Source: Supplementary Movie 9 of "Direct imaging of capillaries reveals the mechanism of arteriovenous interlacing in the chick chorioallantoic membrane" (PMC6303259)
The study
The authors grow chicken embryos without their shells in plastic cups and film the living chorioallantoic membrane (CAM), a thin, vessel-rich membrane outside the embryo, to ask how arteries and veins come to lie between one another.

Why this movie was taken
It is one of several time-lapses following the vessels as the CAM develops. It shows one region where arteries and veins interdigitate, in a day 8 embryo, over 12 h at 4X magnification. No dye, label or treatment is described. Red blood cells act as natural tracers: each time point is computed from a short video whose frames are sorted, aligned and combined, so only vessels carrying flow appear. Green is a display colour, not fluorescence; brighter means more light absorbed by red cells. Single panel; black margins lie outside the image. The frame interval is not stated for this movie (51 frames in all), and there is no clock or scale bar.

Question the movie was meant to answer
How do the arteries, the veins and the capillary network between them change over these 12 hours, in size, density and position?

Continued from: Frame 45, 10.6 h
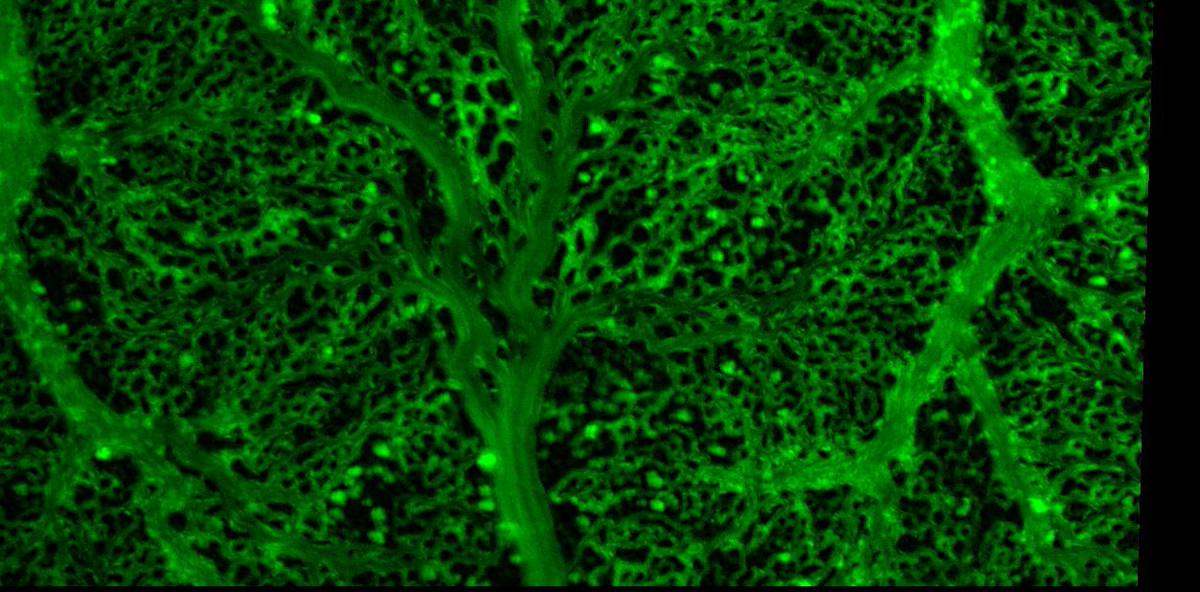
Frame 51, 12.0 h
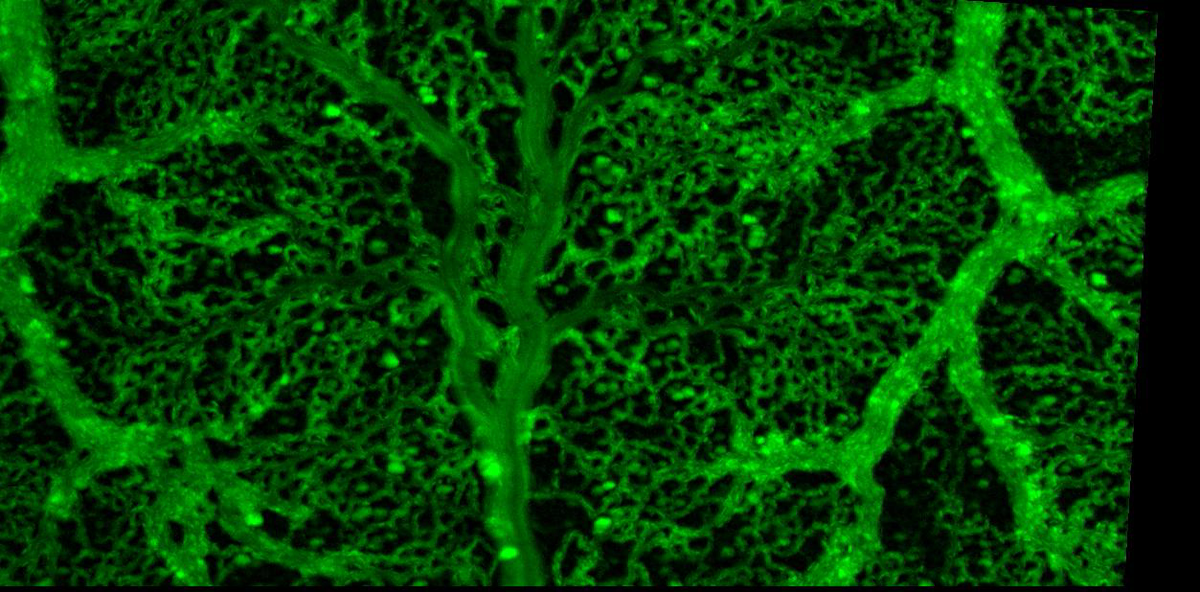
The probably arterial vessels are separating from the capillaries along their flanks while delivering flow through their side branches. The left vessel's upper branch, a thin channel at 10.6 h, is a broad one by 12.0 h. The right vessel's upper branch and the downward branch of its inner fork also strengthen, most simply by existing paths carrying more flow and widening.

Poorly perfused mesh spreads. The share of the bed that stays underfilled through successive frames nearly doubles, from about 13% around 10 h to 24% over the last half hour. Inside the right fork almost no red cells pass after 10.8 h, the end of a decline that began before 9.1 h, and empty tissue also lines the left upper branch and the outer side of the right bend. Pockets open beside the venous arms and trunk as well, so arteries are not the only vessels shedding neighbours. Capillary disconnection or regression along enlarging vessels is likely; in other chick membranes, capillaries thin beside emerging vessels [PMC8669669]. Plasma-filled, bypassed capillaries are not excluded.

The dark patch beneath the venous side channel has largely refilled, so that was intermittent perfusion. The vein keeps its two smooth arms, with islands still separating them near the junction, and its trunk is, if anything, slightly narrower. Spacing barely changes and the inner arterial tip does not advance: the trees still meet through capillaries, with no visible direct shunt.

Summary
Allantoic blood enters the membrane through arteries, crosses a capillary plexus for gas exchange and drains into veins. The flanking vessels look like the arteries, and the central tree like the veins, labelled in another recording of the study; flow direction was not shown.

At 0 h, arteries and vein already interlaced across continuous capillaries. Through 5.8 h the territory grew about 1.5-fold in area while tissue islands stayed equally dense, so capillary loops were added or opened in step with growth. The right artery narrowed by about a quarter by 1.7 h and recovered by 5.8 h.

At 6.0 h the vessels were wider and the mesh about 13% denser. A recording break probably compresses two to three hours of change into this step. Expansion then slowed sharply.

From 4.8 h, mesh above the venous trunk gathered into channels, a broad left arm by about 8.2 h and two smooth arms by 10.6 h, probably through fusion of capillaries. Arterial side branches strengthened, while mesh beside the enlarging vessels gradually emptied by 12.0 h. Capillaries still separated the trees, with no visible direct shunt.

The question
Size: the right artery was well over half as wide again at 6.0 h as at 2.6 h and then changed little. The venous trunk broadened by about a third or more between 4 and 9 h, roughly keeping pace with the tissue, and ended slightly narrower. Side branches enlarged on both sides.

Density: island density held steady to 5.8 h, stepped up at 6.0 h and stayed higher to 12.0 h, even when focus differences were allowed for. The authors attribute the dilation to a new capillary wave that lowers resistance and raises flow. The movie fits that, but the right artery was already widening before 6.0 h, and the break hides the order.

Position: the trees moved apart because the whole territory expanded, not because vessels migrated. After about 7.4 h area hardly grew. Emptying beside arteries would favour arterial branches meeting veins through distant capillaries, but the movie does not prove that mechanism.

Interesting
At 12.0 h, arterial side branches point between neighbouring venous side channels on both sides of the central tree. Interlacing may therefore repeat at finer scales, each branch growing where the other set leaves capillaries to feed or drain. I am fairly sure of the pattern, less of the cause. Map flow, then block one tributary and see whether arterial branches redirect.

Elongated islands persist between the two venous arms while mesh around them merges. In other chick membranes, venules form by fusion of capillaries and loss of islands [PMC8669669], and islands that remain in vessels sit mainly at branch points, in low shear, aligned with the dominant vessel [PMC2911408]. Low shear may likewise spare these. I am moderately confident; following labelled endothelium in individual islands would test it.

Mesh inside the right artery's fork emptied slowly, from about half filled at 8 h to almost nothing after 10.8 h, whereas the patch under the venous channel recovered. Pockets beside the venous arms also emptied, so vessels of both kinds may shed adjacent capillaries as they enlarge, arteries earlier and more widely. I am moderately sure: plasma dye would reveal bypassed but open capillaries, and an endothelial label would show true regression.

